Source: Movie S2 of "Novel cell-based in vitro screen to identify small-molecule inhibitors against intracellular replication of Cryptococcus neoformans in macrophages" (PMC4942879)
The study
The authors screen a library of approved drugs for compounds that limit growth of the fungal pathogen Cryptococcus neoformans inside macrophages, and use live imaging to ask whether shortlisted compounds affect maturation of the phagosomes holding the yeast.

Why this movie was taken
It is the carrier control (0.1% DMSO, no drug) for the drug-treatment movies. J774A.1 mouse macrophages, activated with PMA, were infected for 2 h with serum-opsonised C. neoformans H99-GFP; the medium was then replaced with DMSO-containing medium and imaging began. Single merged panel: brightfield (grey), GFP (green, the fungal cells) and LysoTracker Red (red, a dye that accumulates in acidic compartments). 60x objective; images were captured every 5 min, and the caption gives coverage until 4.5 h post infection. No clock is printed. Scale bar 5 µm. The treatment is known from the caption, not from a label in the frames.

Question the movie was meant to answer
Does the LysoTracker signal around a phagocytosed cryptococcal cell change over time in a carrier-treated macrophage and, if so, when and where?

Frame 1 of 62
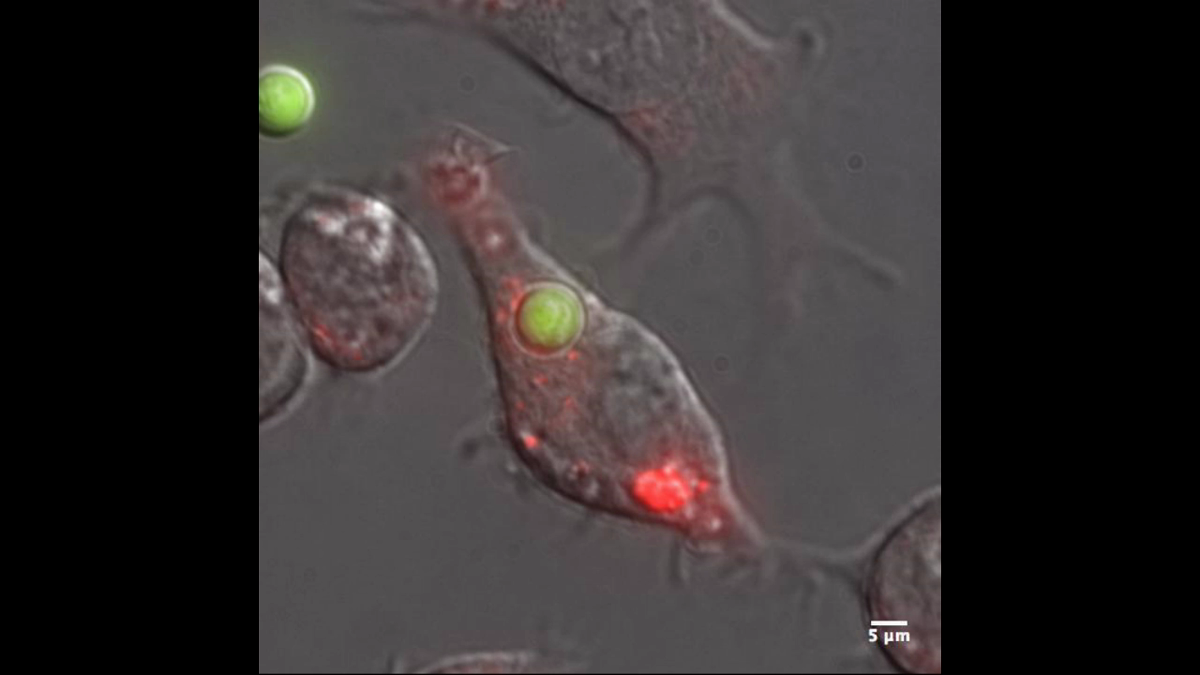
A PMA-activated macrophage has a single GFP-expressing cryptococcal cell that appears to sit in a phagosome, about 2 h after infection began. Normally, opsonised yeast are taken up by complement or Fc receptors, depending on the serum opsonin. The new phagosome then fuses with endosomes and lysosomes, while the V-ATPase pumps protons into its lumen. LysoTracker is a weak base that becomes trapped where pH is low, so it reports acidity rather than fusion, enzyme activity or killing. In other work, Cryptococcus survives and replicates in acidified phagosomes, and can also modify or damage them. This carrier control asks how the compartment's acidity changes without drug.

At this point the host's strongly acidic compartments are mostly elsewhere: a dense LysoTracker-positive cluster, probably lysosomes or a large endolysosomal body, lies at the far end of the cell, beyond the probable nucleus. Only small acidic vesicles and a faint partial rim border the yeast, mainly on one side, with no bright complete ring. The phagosome is therefore probably weakly acidified, although neighbouring vesicles could account for that rim. The yeast is round, unbudded and GFP-positive, and the macrophage is elongated and intact. A second yeast lies apparently outside any macrophage, with no LysoTracker around it.

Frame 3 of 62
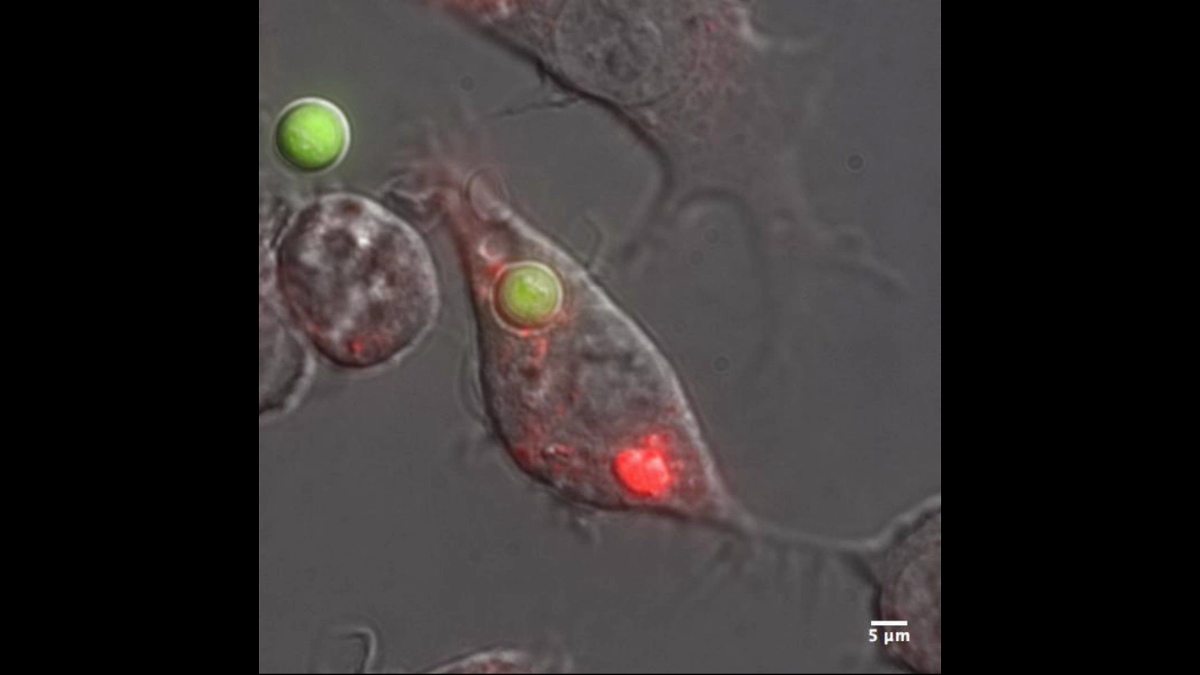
The macrophage is crawling, carrying its phagosome with it. The cell body, yeast and dense acidic cluster have all advanced about 4–5 µm in the same direction while neighbouring macrophages moved much less, so the yeast has mostly been carried by the cell rather than transported within it. The leading end, on the yeast's side, has remodelled into thin, ruffled protrusions, probably driven by actin. Clear vacuoles behind them could be macropinosomes, though no uptake is visible. At the rear, the acidic cluster looks more compact, perhaps through lysosome clustering or fusion, or just a change in focus.

Around the yeast, LysoTracker-positive vesicles have rearranged: a patch remains on the front side, and a short string now touches the side facing the cell body. This fits lysosomes moving on microtubules and docking, but there is still no continuous ring, so acidification of the phagosome has not clearly increased. The yeast remains unbudded. The free yeast has drifted closer to a neighbouring macrophage but still appears extracellular.

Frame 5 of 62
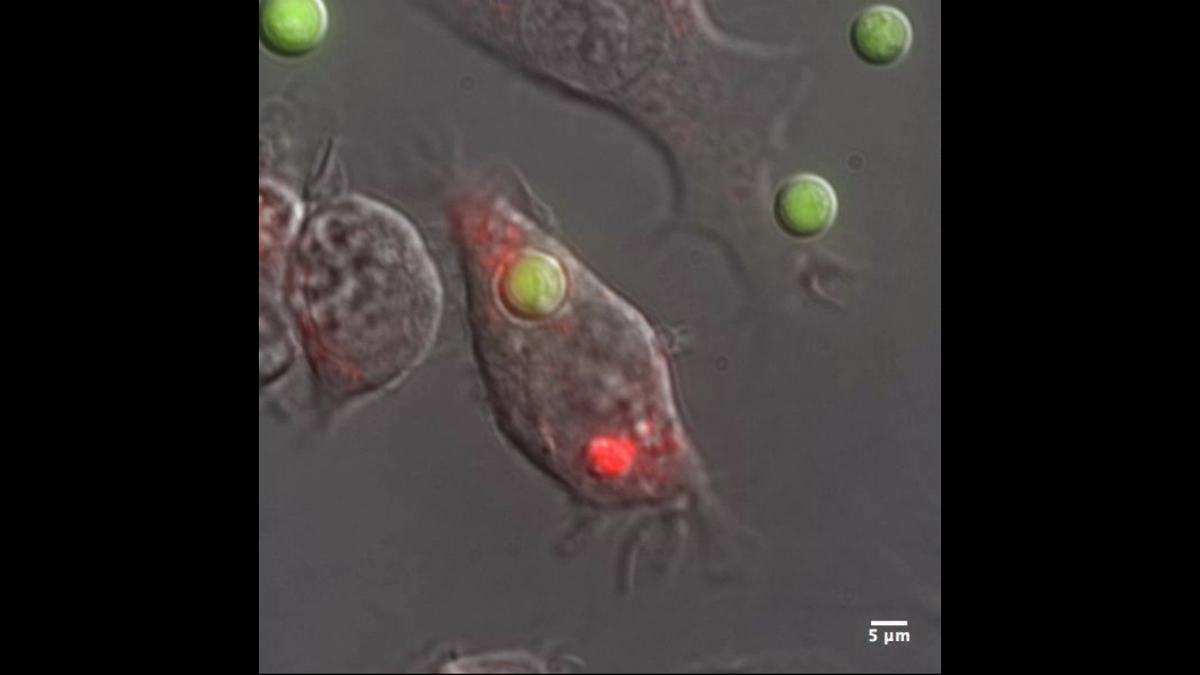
The macrophage's acidic vesicles are crowding against one side of the phagosome, and LysoTracker signal over the yeast itself is rising. The vesicles now pack between the phagosome and the cell's leading tip, while the string on the cell-body side has gone. The rim on the crowded side brightens and stays bright, weaker signal reaches the rest of the border, and signal over the yeast climbs by about 40%; free yeasts show none. Docking with partial fusion could be starting to acidify the lumen, but vesicles lying above or below the yeast could give the same picture, so this is not yet a clear acidic compartment. The yeast remains GFP-positive and unbudded.

The dense acidic body has shifted about 5 µm, mostly across the rear of the cell, while the yeast moved little, so this is movement inside the cell, probably motor-driven or carried by cytoplasmic flow.

Forward crawling has stalled: the leading ruffle has drawn back, and the rear has lost its thin link to a neighbour and now bears finger-like protrusions, suggesting adhesions released and polarity is being renegotiated. The first free yeast has drifted away uncaptured, and two more have arrived, apparently extracellular and without LysoTracker around them.

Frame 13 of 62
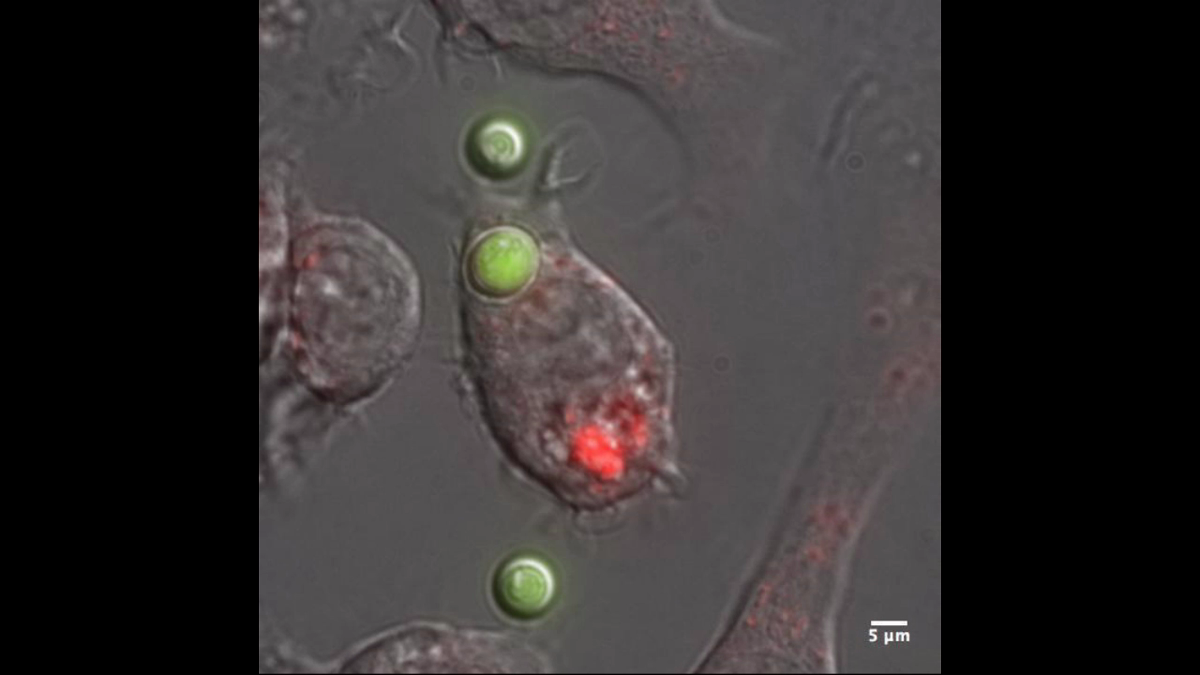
The macrophage briefly surrounds its yeast with weak LysoTracker signal, then loses it, so an early step toward acidification is not sustained. As the crowded vesicles between the yeast and the leading tip thin out, a dim but continuous rim encircles the yeast (frame 8), with signal also lying over the yeast. Over the next three intervals both fade, and by the end signal over the yeast has fallen about fivefold. Limited fusion followed by neutralisation, membrane leakage or vesicle departure could explain this. Out-of-focus vesicles may have contributed to the rim. Bleaching is unlikely to explain the loss, because the dense acidic body hardly dims, and most of the fall precedes a later focus change. In other work, many Cryptococcus phagosomes acidify and then neutralise (PMC9538179).

The former leading tip narrows to a thread, then retracts, and the yeast shifts about 5 µm to the cell's edge. At the opposite end, acidic vesicles form a band along the flank, then gather around the dense body, which becomes lobed, probably by microtubule-based transport. The flank repeatedly ruffles, including a looped fold, and clear vacuoles later lie near the acidic cluster; these may be macropinosomes, although their formation was not caught.

The yeast stays GFP-positive and unbudded. Another yeast now lies just beyond the phagosome-bearing end, out of focus and apparently not engulfed.

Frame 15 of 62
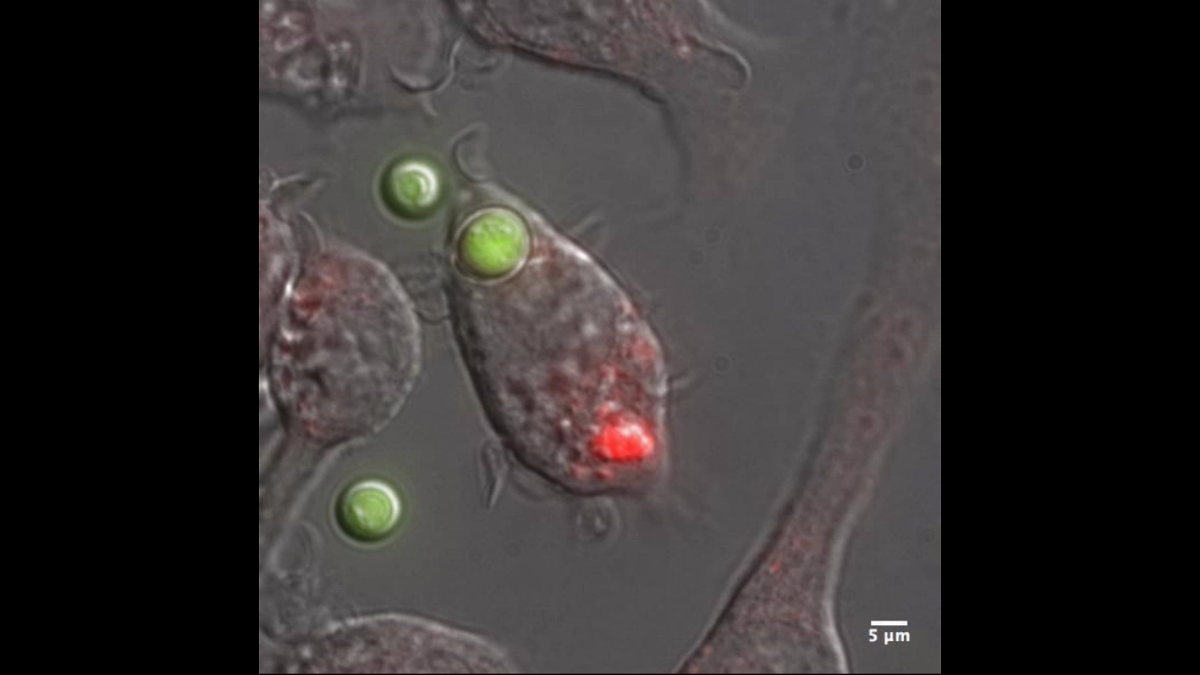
The macrophage is consolidating its acidic compartments at the end opposite the yeast. The two lobes of the dense LysoTracker-positive body merge into a broad mass, which then tightens and settles against the flank. Tight clustering or fusion of lysosomes could produce this, and this resolution cannot separate them. Weaker vesicles remain scattered between that body and the cell centre, probably still in transit.

A small acidic vesicle briefly lies beside the phagosome, then fades or leaves the focal plane, so withdrawal is not complete, but delivery is not sustained either. Only traces of signal border the yeast, and the phagosome still shows no strong acidification. The yeast stays unbudded.

The macrophage narrows and extends a curved ruffle at the phagosome-bearing end, while its opposite end draws in slightly. The yeast shifts about 3 µm that way, probably carried by renewed crawling. Thin membrane folds now bridge to the neighbouring macrophage. Both free yeasts have shifted well away from their earlier positions, supporting the view that they are unattached and extracellular.

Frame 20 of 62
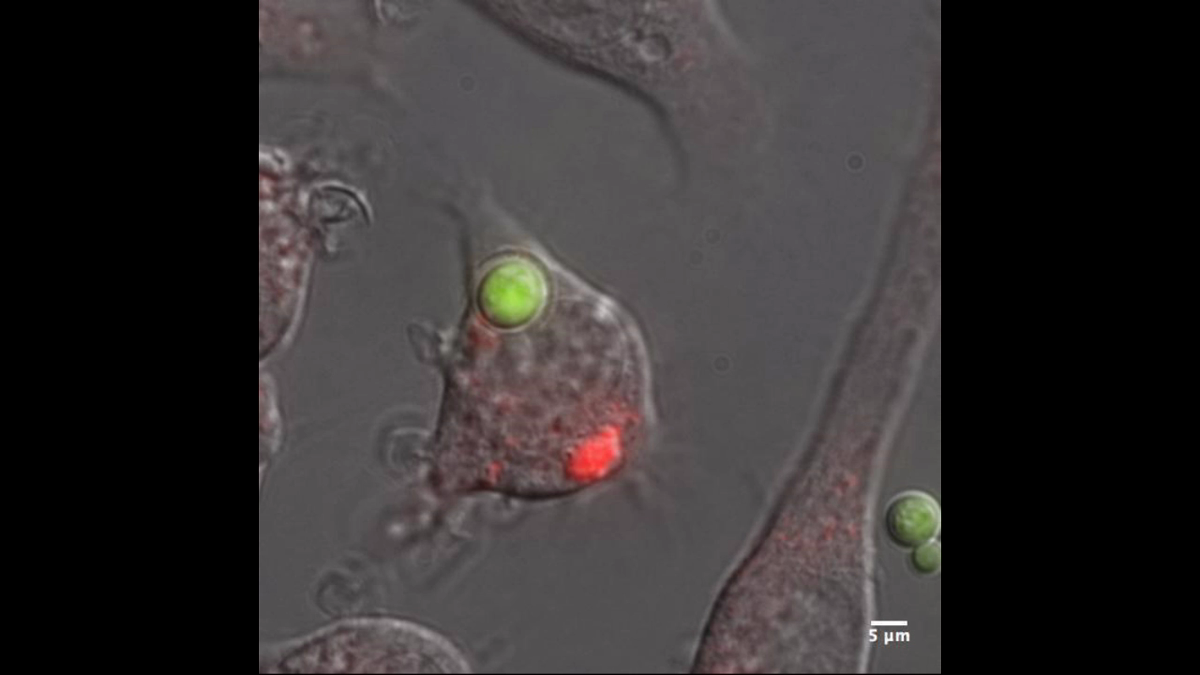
The macrophage is reversing its polarity, so the phagosome-bearing end is becoming the tail. A ruffled protrusion grows from the opposite end, on the side away from the dense acidic body. The yeast's end tapers into a thin trailing extension as the cell shortens into a triangle. The yeast moves about 7 µm toward the cell body, probably drawn in by actomyosin contraction as that end retracts.

Acidic vesicles briefly line the narrow channel between the flank and a smooth, rounded outline, probably the nucleus, then thin out. Meanwhile, a LysoTracker-positive patch builds on the yeast's cell-body side, from a speck to a small cluster. Lysosome delivery has therefore resumed, but these vesicles touch only one side, with no complete ring to show strong phagosome acidification. The main acidic body stays compact and remote.

The phagocytosed yeast remains unbudded. The two nearby free yeasts are gone, and a yeast with an apparent bud has arrived beside another macrophage; its budding was not seen.

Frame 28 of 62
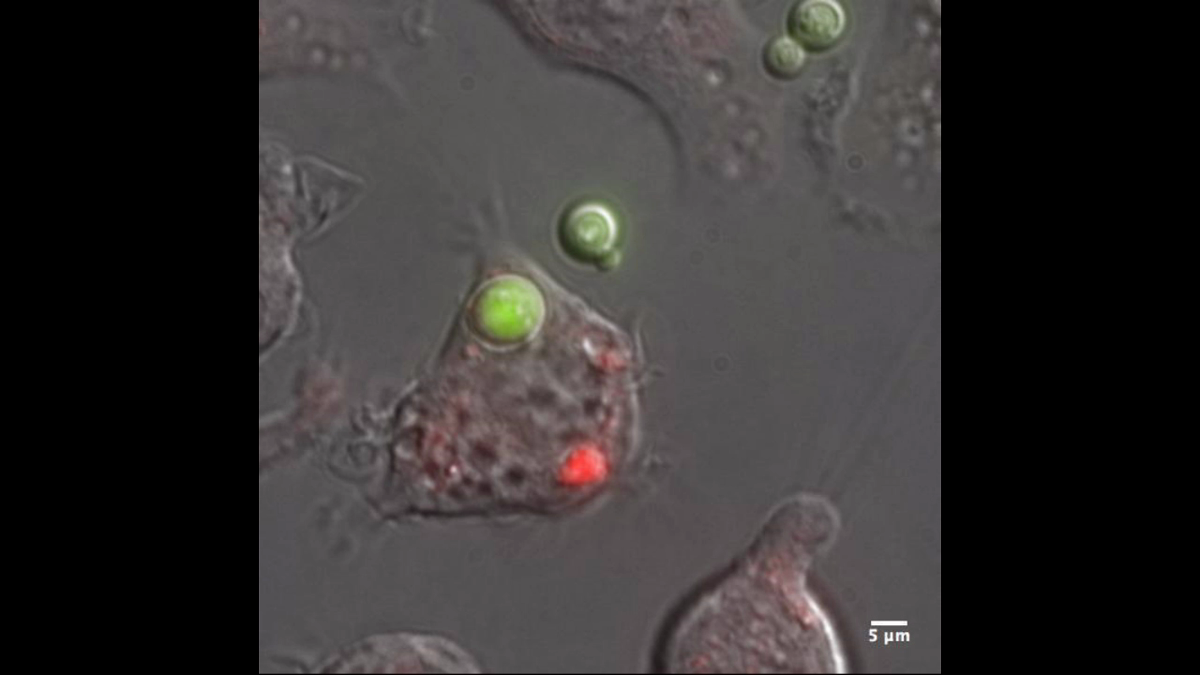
The macrophage is sending its acidic vesicles into the new protrusion and around the probable nucleus, rather than building an acidic phagosome. LysoTracker-positive vesicles fill the protrusion as it extends, then scatter through the cytoplasm as it shortens into a broad, ruffled edge, so the new front was not sustained.

The patch that had built up beside the yeast separates and slides along the flank. A small cluster returns later and dwindles to a speck, repeating the earlier pattern of brief contact. On the opposite flank, a chain of vesicles spreads from the dense body toward the phagosome's end while that body shrinks somewhat. Lysosomes leaving it could explain both changes, though focus may contribute. No complete ring forms.

The tail retracts, carrying the unbudded, GFP-positive yeast about 3 µm toward the cell body. A neighbouring macrophage abruptly withdraws its long process into a knob, leaving thin fibres, probably because adhesions released under contractile tension. A budded yeast now lies beside the infected cell, apparently uningested.

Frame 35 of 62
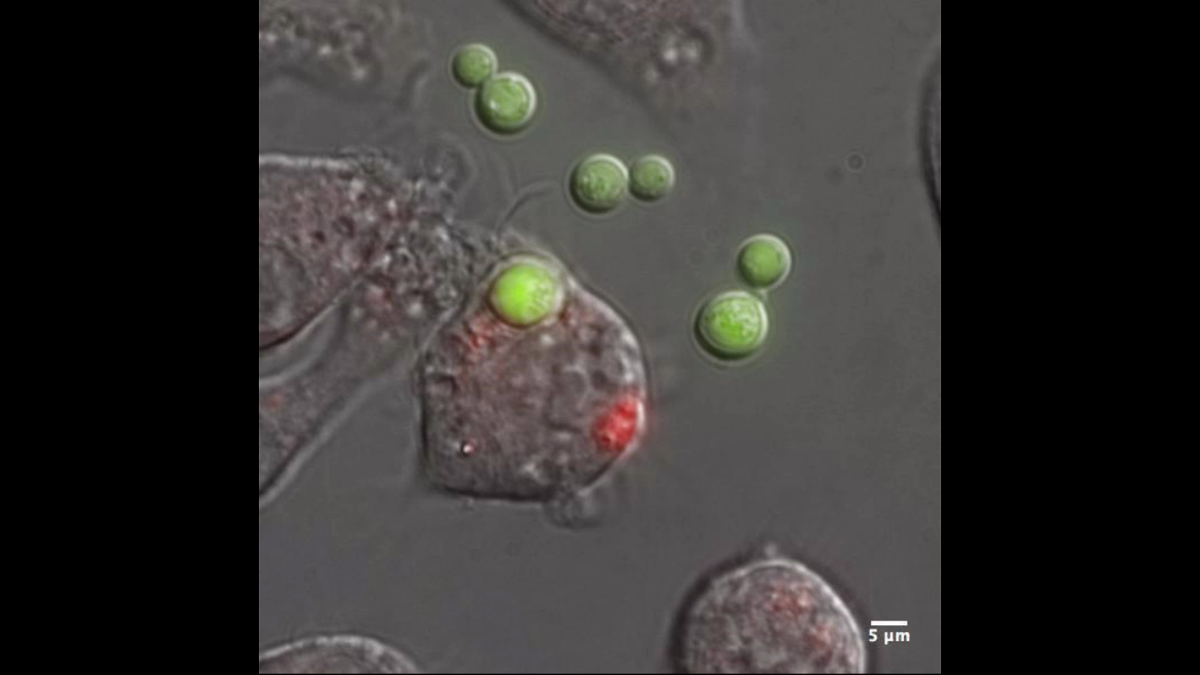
The macrophage is again delivering acidic vesicles to the yeast, and this time they approach along both flanks. LysoTracker-positive spots thin out in the shortened protrusion as a cluster builds beside the phagosome. On the other flank a spot appears and one is then seen nearer the yeast, perhaps the same vesicle. The yeast ends up with a cluster on one side and fainter signal on the other, but no ring, so strong phagosome acidification is still not evident. The dense acidic body turns granular and presses against the flank, favouring clustered lysosomes over one large vacuole.

The cell gives up its protrusion and rounds, with only brief ruffles. The neighbour that had retracted absorbs its knob and rounds too, probably under cortical tension, while another macrophage pushes a ruffled front up to the phagosome's end.

A free yeast's bud enlarges progressively as it drifts, so fungal growth is now visible outside, whereas the internalised yeast remains unbudded.

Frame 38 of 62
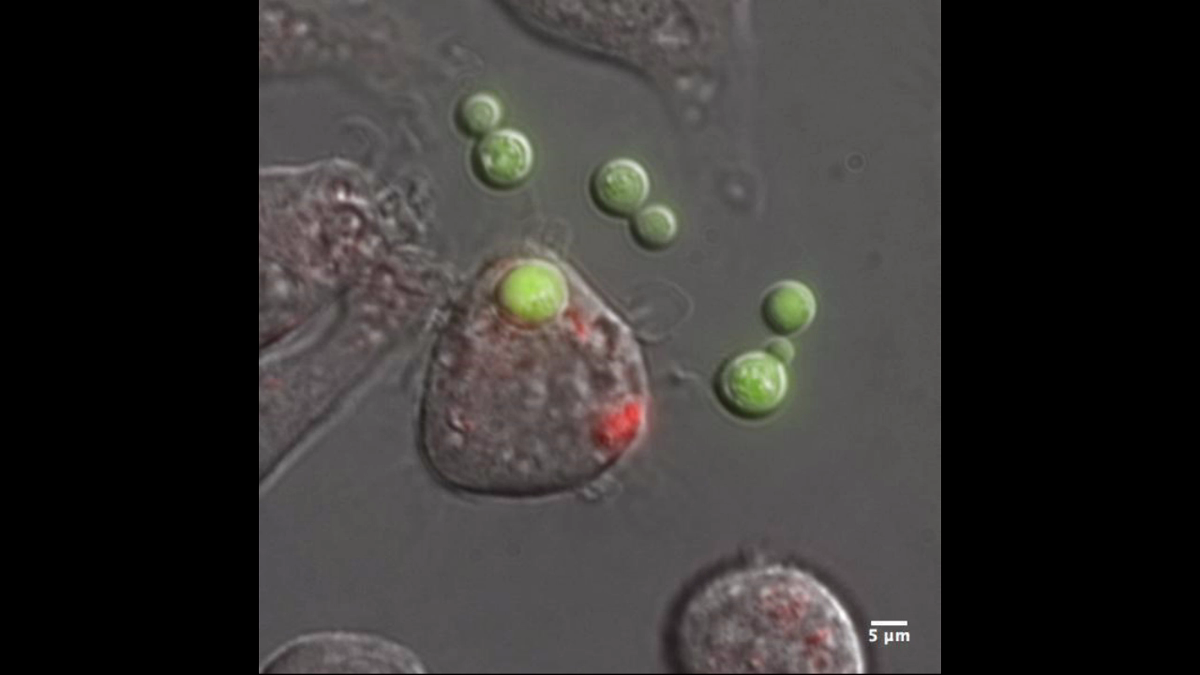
The macrophage's acidic vesicles are switching sides around the yeast, and still none seals the phagosome in a ring. The LysoTracker-positive cluster on one flank disperses, leaving briefly a thin, partial line along the yeast's cell-body border, while a spot on the other flank grows into an elongated cluster just behind the phagosome. These vesicles lie on the same side as the dense acidic body, so they may have come from it, but no transfer is visible and that body stays bright. Contact is therefore renewed, without clear evidence of lasting acidification.

The infected cell resorbs the ruffle at its broad end and tapers toward the yeast, while a thin membrane loop spreads from that flank. The neighbouring macrophage's ruffled front backs away.

Outside, a budded yeast starts a second bud beside its first daughter, which stays close by as the new bud enlarges. Growth conditions thus support repeated budding, whereas the internalised yeast remains GFP-positive and unbudded.

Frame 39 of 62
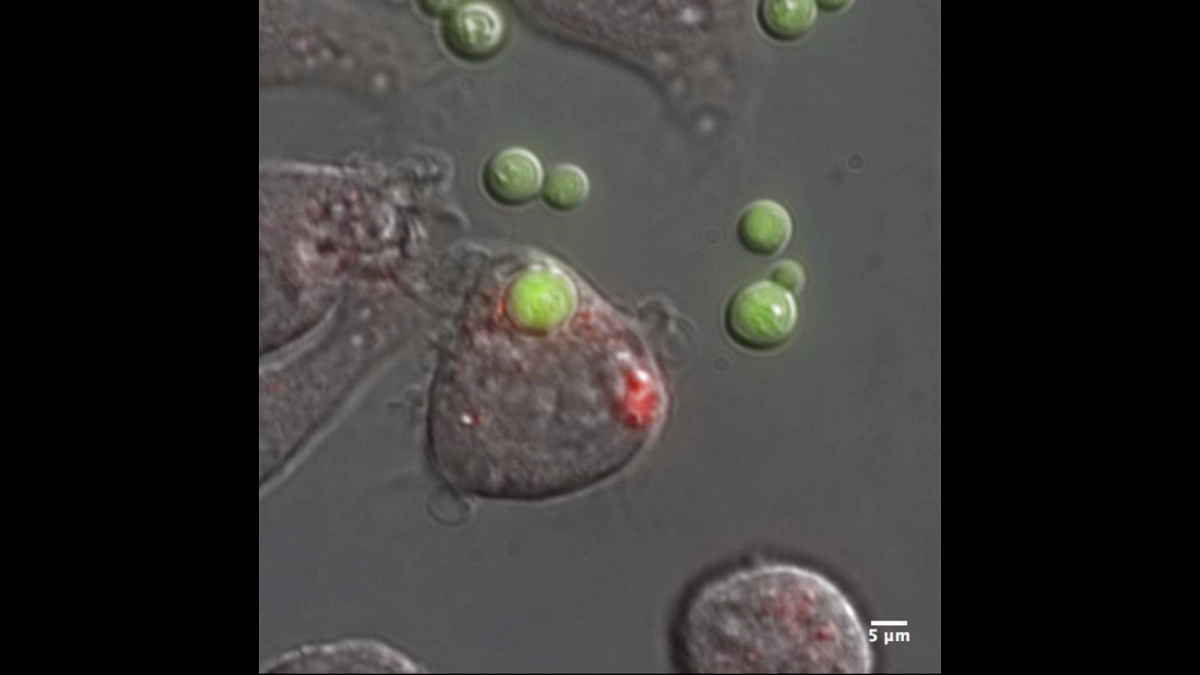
The macrophage again has acidic vesicles on both sides of its phagosome, but they still form only partial borders. A LysoTracker-positive crescent now lies against the flank of the yeast that had almost lost its signal, while the cluster on the other flank breaks into fainter spots. Such a switch within one imaging interval fits vesicles docking and leaving, or a change in focal plane, better than a steady fall in phagosomal pH.

The dense acidic body moves about 4 µm along the flank toward the yeast and looks more lobed. The yeast itself shifts only about 2 µm as the cell bulges toward that flank, so transport within the cell probably contributes, though the body remains separate from the phagosome.

The membrane loop on that flank collapses into a crumpled ruffle and another loop appears at the broad end, indicating continued local protrusion. Outside, the second bud enlarges while the internalised yeast stays GFP-positive and unbudded.

